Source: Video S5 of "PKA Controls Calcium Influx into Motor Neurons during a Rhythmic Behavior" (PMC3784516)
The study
The authors use genetics, behavioural scoring and live calcium imaging in C. elegans to ask what the kinase PKA does in the GABAergic neurons (AVL and DVB) that control the enteric muscles during the defecation motor program, a rhythmic behaviour that includes posterior body wall muscle and enteric muscle contractions.

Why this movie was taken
It shows one representative defecation cycle in a young adult expressing constitutively active PKA only in GABAergic neurons (unc-13(s69); vjIs58; vjIs102). The unc-13 mutation nearly paralyses the worm for imaging. The calcium sensor GCaMP3 (green, brighter when calcium rises) is expressed in AVL and DVB; AVL lies in the head, and the tail region with DVB is filmed here. The paper measures the synaptic region of DVB, where it contacts the enteric muscles. Single panel, widefield, 40x oil objective, 4 frames per second; printed clock runs from about 19.0 to 44.1 s. No scale bar.

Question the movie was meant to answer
Does DVB calcium change during a defecation cycle in this genotype, when, where and for how long, and how does this relate to visible muscle contractions?

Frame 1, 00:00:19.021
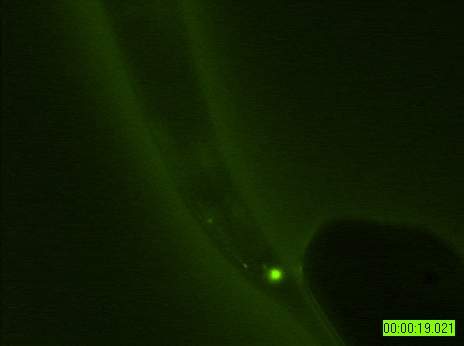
The tail contains the output end of the defecation circuit. DVB's cell body sits near the rectum; its process meets the enteric muscles and runs forward in the ventral cord, where AVL's axon also extends back from the head and couples to DVB through INX-1 gap junctions (PMC9120479). From other work, an intestinal calcium pacemaker starts each cycle about every 50-60 s. The gut releases protons that contract the posterior body wall muscles, and the peptide NLP-40, which acts on the receptor AEX-2 in AVL and DVB. AEX-2 signals through Gs, cAMP and PKA, promoting calcium influx and GABA release. GABA excites the enteric muscles here through the cation channel EXP-1, driving expulsion.

With PKA locked on in these neurons, the movie asks whether DVB calcium still waits for the gut's timing signal or rises outside it. The unc-13 mutation nearly paralyses the worm, but the authors report that its expulsion step stays normal, so a DVB signal should still be able to contract the enteric muscles.

GCaMP3 is brightest in one compact spot beside the rectum, probably the DVB soma, with a faint bead beside it and a few dim spots forward along the body edge, probably neurites. The neurites look quiet, but one frame cannot establish a baseline: a bright soma may reflect its thickness and sensor content rather than high calcium. Muscle contraction likewise cannot be judged yet.

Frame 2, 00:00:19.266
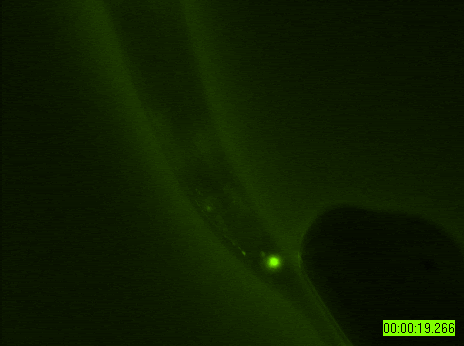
DVB shows no clear calcium rise over this quarter second. GCaMP3 in the probable soma and the neurites ahead of it stays at about the same level. The nearest neurite spot is slightly crisper, but a small focus change as the tail moves could explain that. Two frames only begin to define a baseline, though they give no sign of a neurite transient under constantly active PKA.

The tail shifts toward the head, carrying the soma and neurites together. This could be the start of a posterior body wall contraction, with muscle further forward pulling the tail. However, the spacing between soma and neurite spots is unchanged, so the tissue around DVB has not measurably shortened. The dark region beside the tail, probably outside the worm, moves by a similar amount, so drift of the preparation remains equally possible. If the muscle is contracting, continued shift or shortening should follow. Enteric muscle contraction is not evident.

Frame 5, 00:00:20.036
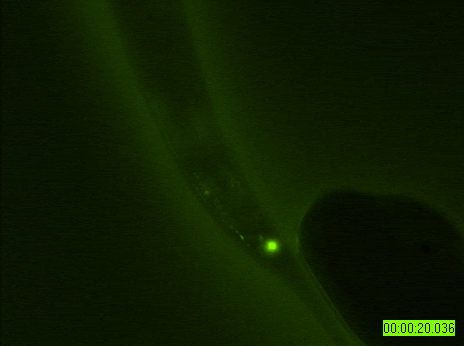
DVB remains near its resting signal as far as about a second of film can show, so constantly active PKA has not produced a visible calcium rise in the synaptic region by this point. The soma keeps its steady GCaMP3 signal. The neurite nearest it looks slightly more sharply beaded, but no brightening spreads along the process, and a small focus change could account for the difference. PKA probably still needs a trigger, such as the gut's NLP-40 signal, or has not yet driven spontaneous influx.

The tail keeps travelling headward, faster toward the end. Yet soma, neurites and the dark region beside the tail, including a mark inside it, all move by nearly the same amount, and the spacing along DVB is preserved. That weakens my suggestion of posterior body wall contraction: the whole preparation is probably moving, although muscle further forward could still be pulling the tail. No local shortening or enteric muscle contraction is evident.

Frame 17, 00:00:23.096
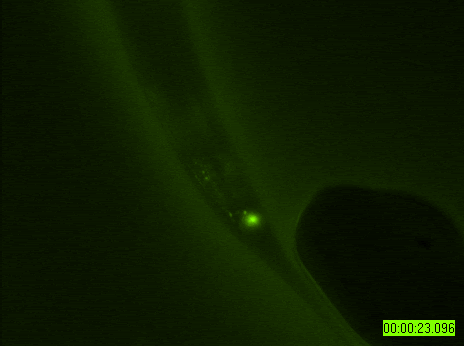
The posterior body wall muscles now contract, so the gut's cycle signal has probably reached the tail. DVB's soma holds nearly still until about 22.5 s, then is pulled quickly headward by 23.1 s, while the dark region beside the tail barely moves. The distance from soma to a bright granule cluster ahead, probably autofluorescent gut granules, falls by roughly a quarter, showing true local shortening. The slow slide before 20.6 s was therefore probably mostly drift, separate from this contraction.

This step needs no DVB output: from other work, protons from the intestine activate the muscle directly. DVB stays at baseline until the contraction, so constantly active PKA has not visibly raised calcium in the preceding 3.5 s. The bead beside the soma now looks brighter, but the soma blurs and the bead is pressed against it, so focus and overlap are likelier than calcium influx. In the paper's wild-type film, prepared the same way, DVB fires about 6 s after this contraction begins and the enteric muscles contract at once; neither is evident yet here.

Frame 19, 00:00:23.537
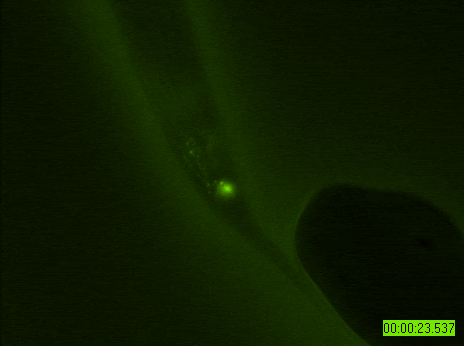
The posterior body wall muscles are still shortening and now pull the whole tail forward. DVB's soma continues headward at a nearly steady speed, while the dark region beside the worm stays still, which excludes drift. The soma also closes on the gut granules ahead by roughly another sixth. That local shortening slows in the second half as the granules pick up speed, so muscle ahead of them is probably contributing more of the pull.

DVB gives no sign of a calcium rise during this movement. GCaMP3 in the soma looks dimmer and more diffuse, and the bead at the start of the forward process fades rather than strengthens, while the bead nearest the soma brightens only as it is squeezed into the soma's blurred glow. Body wall contraction and its mechanical pull are therefore not visibly enough to activate DVB, even with PKA locked on. If the usual order holds, its calcium rise should come later, near the enteric muscle step, which is not yet evident.

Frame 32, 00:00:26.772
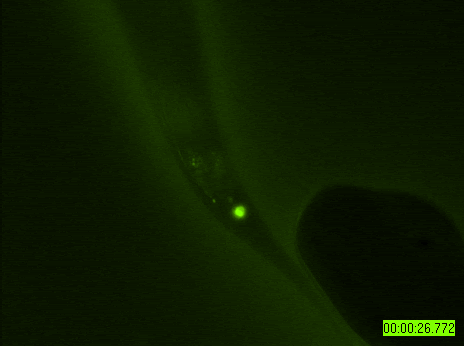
The posterior body wall muscles finish contracting and relax. DVB's soma is pulled headward until about 24.1 s, holds through 24.5 s, then returns tailward, fastest around 26 s, while the dark region beside the worm stays still. The gap between soma and the gut granules ahead shortens slightly, then reopens by about 40%, so the tissue itself is lengthening as the muscle lets go, probably as the proton signal from the gut fades.

DVB shows no calcium rise that can be separated from this movement. Its soma brightens sharply from about 25 s, but it also becomes more compact as the tail returns, recovering roughly the brightness it had before the contraction blurred it. The bead at the start of the forward process likewise recovers without passing its earlier resting level, and the bead beside the soma dims as it separates from the soma's glow. The soma dims and recovers in the same way during body wall contraction in the paper's wild-type film, well before DVB fires there. Constantly active PKA has therefore not brought the synaptic rise forward into this interval. Enteric muscle contraction is not evident; the lengthening looks like simple relaxation.

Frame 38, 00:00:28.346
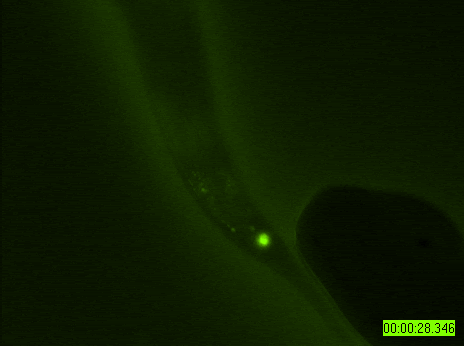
The posterior body wall muscles keep relaxing, letting the tail stretch back out. DVB's soma returns tailward, fastest around 27.3 to 27.6 s, then slows almost to rest by 28.3 s, while the dark region beside the worm stays fixed. The gaps from soma to the nearest process spot and to the granular cluster ahead both widen by roughly 15 to 20%, confirming lengthening of the tissue itself. The smooth slowdown fits elastic recoil, with no sharp tug near the rectum to suggest enteric muscle contraction.

DVB shows no synaptic calcium transient nearly 6 s after contraction began. That is close to the moment DVB fires in the paper's wild-type film, about 6 s after the same landmark, so the neuron is not yet clearly late. GCaMP3 stays bright in the soma, but its near-saturated core could hide changes; the thin process and the beads at the rectum, which would report the synaptic signal, stay at or slightly below their resting level. PKA locked on has thus not made DVB fire before its expected time.

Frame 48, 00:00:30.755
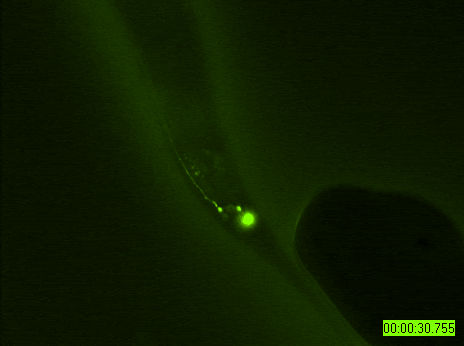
DVB now fires a clear calcium transient, and it appears in the process before the soma. At 30.3 s the beads beside the rectum strengthen while the soma is unchanged; by 30.5 s they saturate GCaMP3 and a line lights forward along the ventral side, and only then does the soma's bright core begin to expand. Dim rounded profiles between the beads also light up, probably parts of the process passing around the rectum. The gut granules brighten little, so refocusing alone is unlikely; calcium channels have probably opened in the synaptic region. The forward line may be DVB's axon, AVL's, or both: in other work AVL's spike travels to the tail and triggers DVB through INX-1 (PMC9120479).

Between 30.3 and 30.8 s the tail is pulled sharply headward against the still surroundings, and the gap from soma to granules shortens by roughly 15%. This is probably the enteric muscle contraction: wild type makes a similar jerk within half a second of DVB firing, whereas the paper's GABA-deficient unc-25 film shows the DVB spike without the jerk. No expelled gut contents are visible here.

The onset comes about 7.5 s after body wall contraction began, against roughly 5 to 6 s in the paper's wild-type, unc-25 and unc-2 films. The lag is thus modestly long, consistent with a response to the gut signal, although single cycles cannot show that PKA delayed it.

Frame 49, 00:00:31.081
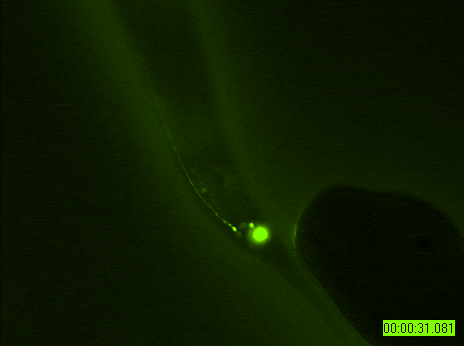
DVB's calcium remains high while the muscle twitch that accompanied it lets go. The GCaMP3-saturated area of the soma grows by more than half, so somatic calcium is probably still climbing behind the process. The process stays lit continuously far forward, and its beads nearest the rectum remain bright. The gut granules fade, so better focus is unlikely to explain the persistent signal. The middle of the process looks slightly thinner and dimmer, but the focal shift prevents reading this as calcium decline.

The tail springs back tailward within about a third of a second, and the process straightens as the stretch from granules to nearest bead lengthens by roughly 10%. The bead-to-soma gap instead shortens by about 10%, so tissue near the rectum may still be contracted or tilting. The earlier body wall contraction took several seconds to relax, so this brevity favours enteric muscle contraction; in the paper's wild-type film the expulsion jerk is over about as quickly. The muscle relaxes while DVB calcium is still raised, so contraction seems tied to the onset of the signal, perhaps because release or the muscle's response soon fades.

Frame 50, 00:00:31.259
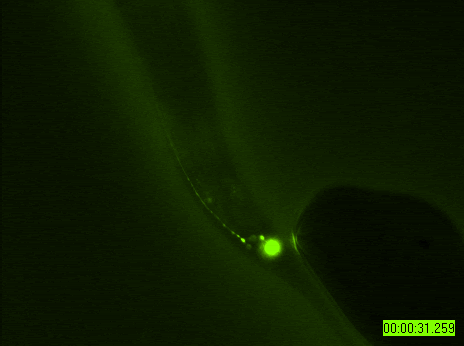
The muscle around the rectum keeps letting go while DVB's calcium stays high. The soma continues tailward against still surroundings and moves further than the nearest bead, which in turn moves further than the gut granules. The tail is therefore still stretching out rather than only being carried back. The bead-to-soma gap, which had shortened at the last step, reopens by roughly 10%, as does the granule-to-bead stretch. Relaxation has now reached the tissue beside the rectum, which supports a brief contraction there, probably of enteric muscle, although tilt could still contribute.

GCaMP3 remains saturated in the beads nearest the rectum, and the saturated soma core is still larger, so the transient has not begun to fall. The forward process becomes thinner and more beaded as it is stretched, but its contrast against the tissue holds, and more of its far end is now visible; lengthening and focus explain its change of form better than any recovery of calcium.

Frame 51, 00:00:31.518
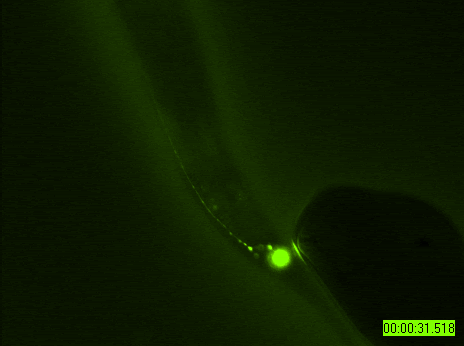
The muscle around the rectum and just ahead of it goes on relaxing, while DVB's calcium stays high. The soma again travels furthest tailward, the nearest bead less and the gut granules least, against still surroundings, so the tissue is still lengthening. The bead-to-soma gap gains only about 6% and the granule-to-bead stretch about 3%, less than in the previous step, as expected for a twitch nearing the end of its recoil.

GCaMP3 remains strong in the beads nearest the rectum, and the saturated soma core widens by more than a tenth. The granules do not brighten, so calcium is probably still accumulating in the soma, although blur around a saturated cell can exaggerate this. The forward process is thin but holds its contrast, so it shows no recovery.

DVB's calcium has now stayed raised for over a second without a second contraction. In the paper's wild-type film the synaptic signal falls to half about 1.3 s after it begins; here it has not fallen at all. The contraction is no longer for that: the muscle appears to respond to the start of the calcium signal rather than to its whole length, perhaps because GABA release or the muscle's response runs down.

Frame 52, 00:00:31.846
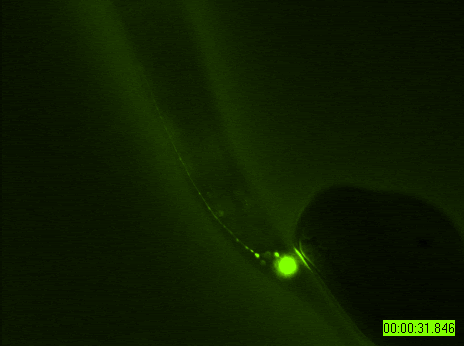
The muscle around the rectum has almost finished relaxing, and DVB still holds its calcium high. Soma, nearest bead and gut granules now travel tailward together, by nearly equal amounts against the still surroundings. The bead-to-soma gap gains only about 1% and the granule-to-bead stretch about 2%, too little to count as further lengthening. The local recoil has probably ended, so muscle further forward is letting go and carrying the tail back as a unit.

GCaMP3 stays strong in the beads nearest the rectum and in the saturated soma, whose core grows less than before, so somatic calcium may be levelling off, although saturation hides its peak. The thin forward process keeps its contrast and remains traceable far toward the head. About 1.5 s after onset, DVB's transient clearly outlasts the twitch, and no second contraction follows. Slow GCaMP3 decay alone is an unlikely reason, since the same sensor has already fallen below half its peak by this time in the paper's wild-type film; continued influx or slowed clearance, perhaps promoted by PKA, fits better.

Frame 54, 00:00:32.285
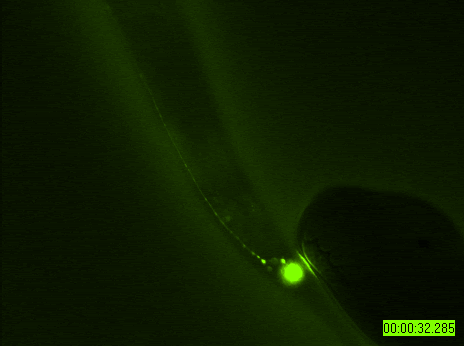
The muscle ahead of the rectum is still relaxing and lets the tail glide back, while DVB holds its calcium high. Soma, nearest bead and gut granules again move tailward almost together, at a slightly slower pace toward the end. The bead-to-soma gap is unchanged and the granule-to-bead stretch gains only about 3%. The local recoil near the rectum therefore does look finished, with slight lengthening left further forward.

GCaMP3 shows no decline about 2 s after onset: the beads nearest the rectum stay saturated, the unsaturated forward process keeps a flat signal, and the saturated soma core is slightly larger. In the paper's wild-type film the synaptic signal has dropped to well under half of its peak by this time. This persistence therefore tilts me further toward continued calcium influx or slow clearance, perhaps promoted by PKA; saturation could hide an early fall in the soma and beads but not in the forward process. No second contraction accompanies the sustained calcium.

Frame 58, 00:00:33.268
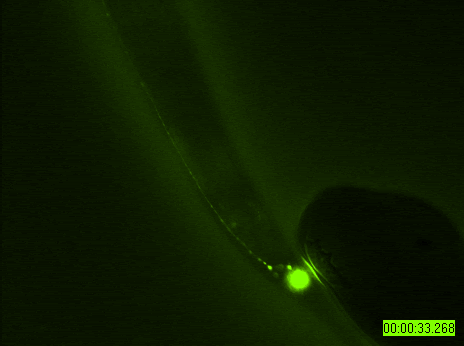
The muscle ahead of the rectum nears the end of its relaxation, while DVB's calcium stays raised. Soma, nearest bead and gut granules move tailward by almost equal amounts, and the spacings between them hardly change, so the tissue around DVB is back at a stable length. The glide slows to less than half its pace after 32.8 s, as expected when elastic recoil runs out; no pull headward interrupts it, so no second enteric muscle contraction is evident.

GCaMP3 still lights the process about 3 s after onset, and the axon remains traceable far forward at a steady contrast. The beads nearest the rectum stay saturated, while the soma core has grown a little further. This steadiness without local movement makes motion or refocusing an unlikely cause of the sustained signal. DVB probably keeps admitting calcium or clears it slowly. In the paper's wild-type film the synaptic signal is nearly back to rest by this point, so the prolonged plateau fits the report that constantly active PKA extends DVB calcium transients (PMC4657007, citing this group's work), although this film alone is one cycle.

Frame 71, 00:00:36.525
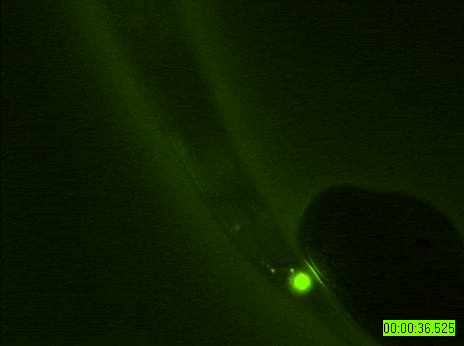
DVB now recovers from its calcium transient. GCaMP3 in the process holds until about 34.0 s, thins from about 34.3 s, and has fallen by half near 35 s; by 36.5 s the forward axon is almost lost. The beads nearest the rectum leave saturation slightly later and stand out last, smaller and dimmer. The saturated soma core begins to shrink at about the same time as the process but more slowly, losing roughly a fifth of its width, as expected if its larger volume clears calcium more slowly. The gut granules stay about equally visible, so loss of focus is unlikely to explain the fade.

The transient therefore lasts about 5 to 6 s at half height: a plateau of roughly 4 s, then a fall over 2 to 3 s. The synaptic signal lasts only about 1.3 s by the same measure in the paper's wild-type film. The flat top followed by a fall makes slow clearance alone less likely; calcium influx probably continued through the plateau, then stopped, leaving pumps and buffers to restore the resting level. PKA locked on thus goes with a much longer DVB signal but does not hold calcium permanently high.

The tail only creeps tailward with its spacings preserved, so no muscle contraction accompanies the recovery.

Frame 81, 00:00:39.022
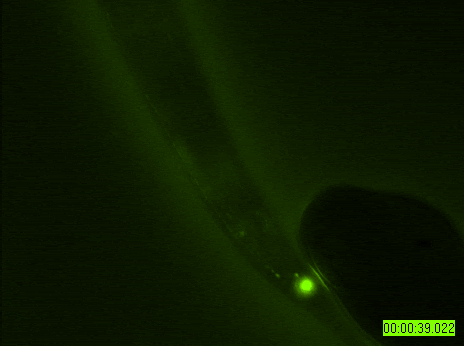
DVB continues to clear calcium after its transient, and its soma now holds most of the remaining excess. The saturated GCaMP3 core shrinks step by step and loses roughly another third of its width. The bead at the start of the forward process fades almost to its pre-spike level, the bead beside the soma remains a little brighter, and the forward axon is reduced to faint traces. The gut granules stay visible, so defocus or bleaching is unlikely to explain the whole decline. Pumps and exchangers are probably removing calcium and refilling internal stores, with the soma lagging because it has less membrane for its volume.

Since the beads reach only the end of their fall at 39 s, the full return to rest takes about 8 to 9 s, longer than the 5 to 6 s width of the main signal. No new rise interrupts the decline, so locked-on PKA does not by itself restart DVB within this interval.

The tail stops creeping by about 37.8 s and then rests with its spacings preserved, so the muscles are quiet.

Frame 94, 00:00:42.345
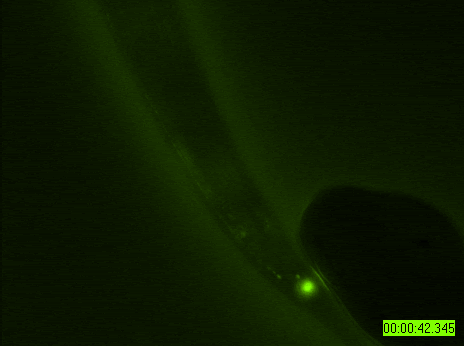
DVB is in the last, slow stage of recovery, and its soma finishes behind its process. The saturated GCaMP3 core keeps shrinking, with no reversal, until only a small bright centre remains inside a graded halo, close to the size it had before the spike. Somatic calcium has therefore needed about 12 s from onset to approach its starting level. The bead at the start of the forward process already sits at its pre-spike level, and the one beside the soma dims slightly further, so calcium in the process is probably at or close to rest. A slight focus change, suggested by clearer streaks further forward, could contribute to the soma's softening but hardly to its steady loss of core.

No second rise appears while calcium clears. That does not mean DVB always waits for the gut here: the paper's companion film of the same genotype shows an ectopic DVB spike between cycles, with a similarly long plateau and no expulsion. Locked-on PKA therefore seems able to release such spikes at times, but none occurs in this stretch. The tail shifts only minutely, with its spacings preserved, so neither body wall nor enteric muscle visibly contracts.

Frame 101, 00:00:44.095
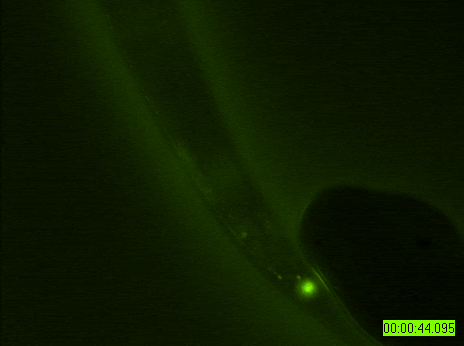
DVB is back at rest, as far as this film can show. The GCaMP3-bright centre of the soma fades slightly further and is now about as large and bright as just before the spike, while the bead at the start of the forward process holds its pre-spike level and the one beside the soma stays only slightly above it. Calcium extrusion has therefore essentially caught up with the load about 14 s after onset.

The tail shifts only minutely tailward with the spacing from soma to beads unchanged, so neither body wall nor enteric muscle visibly contracts.

The film thus shows one clear transient, starting in the process about 7.5 s after body wall contraction began and accompanied by one brief twitch, probably the enteric muscle step. Set against the paper's wild-type film, the twitch follows calcium in the same order, but the synaptic signal lasts about four times as long, and its onset is a little later. Single cycles cannot give the size of either effect. PKA locked on leaves DVB able to rest; whether it would fire again before the next gut signal is not seen here, because recording stops about 21 s after body wall contraction began.

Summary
An intestinal pacemaker times the defecation cycle. From other work, gut protons contract the posterior body wall muscles, and NLP-40 then activates AVL and DVB through AEX-2, cAMP and PKA, so that calcium influx releases GABA onto the enteric muscles.

DVB's process stayed quiet from 19.0 s. The posterior body wall muscles began contracting at about 22.5–22.8 s, pulling the tail headward and shortening it until about 24.5 s, then relaxed until about 28.3 s. The soma brightened near 25 s, but only back to its earlier level as it came into focus.

At 30.3 s the beads beside the rectum brightened first; by 30.5 s they were saturated and the process lit forward, and the soma followed, growing brighter until about 34 s. A headward twitch by 30.8 s largely recoiled within about half a second. The process held until about 34 s, fell by half near 35 s and was nearly dark by 36.5 s. The soma took until 42–44 s to return to its pre-spike size. PKA locked on in these neurons thus did not hold DVB calcium permanently high.

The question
Mostly answered. DVB calcium rises once, in the synaptic region near the rectum and far forward, about 7.5 s after body wall contraction begins. It lasts roughly 4.6 to 5.6 s at half height. In the paper's wild-type film, also in unc-13, the synaptic signal starts about 6 s after body wall contraction and lasts about 1.3 s. The signal is therefore clearly prolonged here, as reported for constantly active PKA (PMC4657007); the slightly later start fits that paper's finding of a longer interval between the body contractions, but rests on single cycles.

One brief twitch follows onset within half a second. It is probably enteric muscle, because wild type makes the same jerk on expulsion and the unc-25 film, without GABA, shows the spike but no jerk. No expelled material is visible here. No earlier rise near body wall contraction is evident, although blur limits that view. This cycle shows no spike between cycles, but the companion film of the same genotype does.

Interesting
1. DVB's calcium outlasts the twitch by several seconds. Loss of UNC-13 is an unlikely reason, since expulsion is normal in that mutant. Release or the muscle's response may run down after onset. The mismatch is clear; the cause is a guess. Imaging calcium in neuron and enteric muscle together would test it.

2. Calcium appears in the beads before the soma, and the soma peaks and recovers later. The signal probably starts in the process, and the soma's larger volume, or release from internal stores, slows its changes. The order is clear; saturation hides the soma's true peak. A lower-affinity sensor, combined with blocking the ryanodine receptor UNC-68, could separate these.

3. Calcium lights a process far forward of the rectum. It could be DVB's axon or AVL's, which fires first and drives DVB through INX-1 in other work (PMC9120479). The extent is clear, but the identity and direction of spread are not. Expressing the sensor in DVB alone, ablating AVL, or faster imaging would distinguish them.

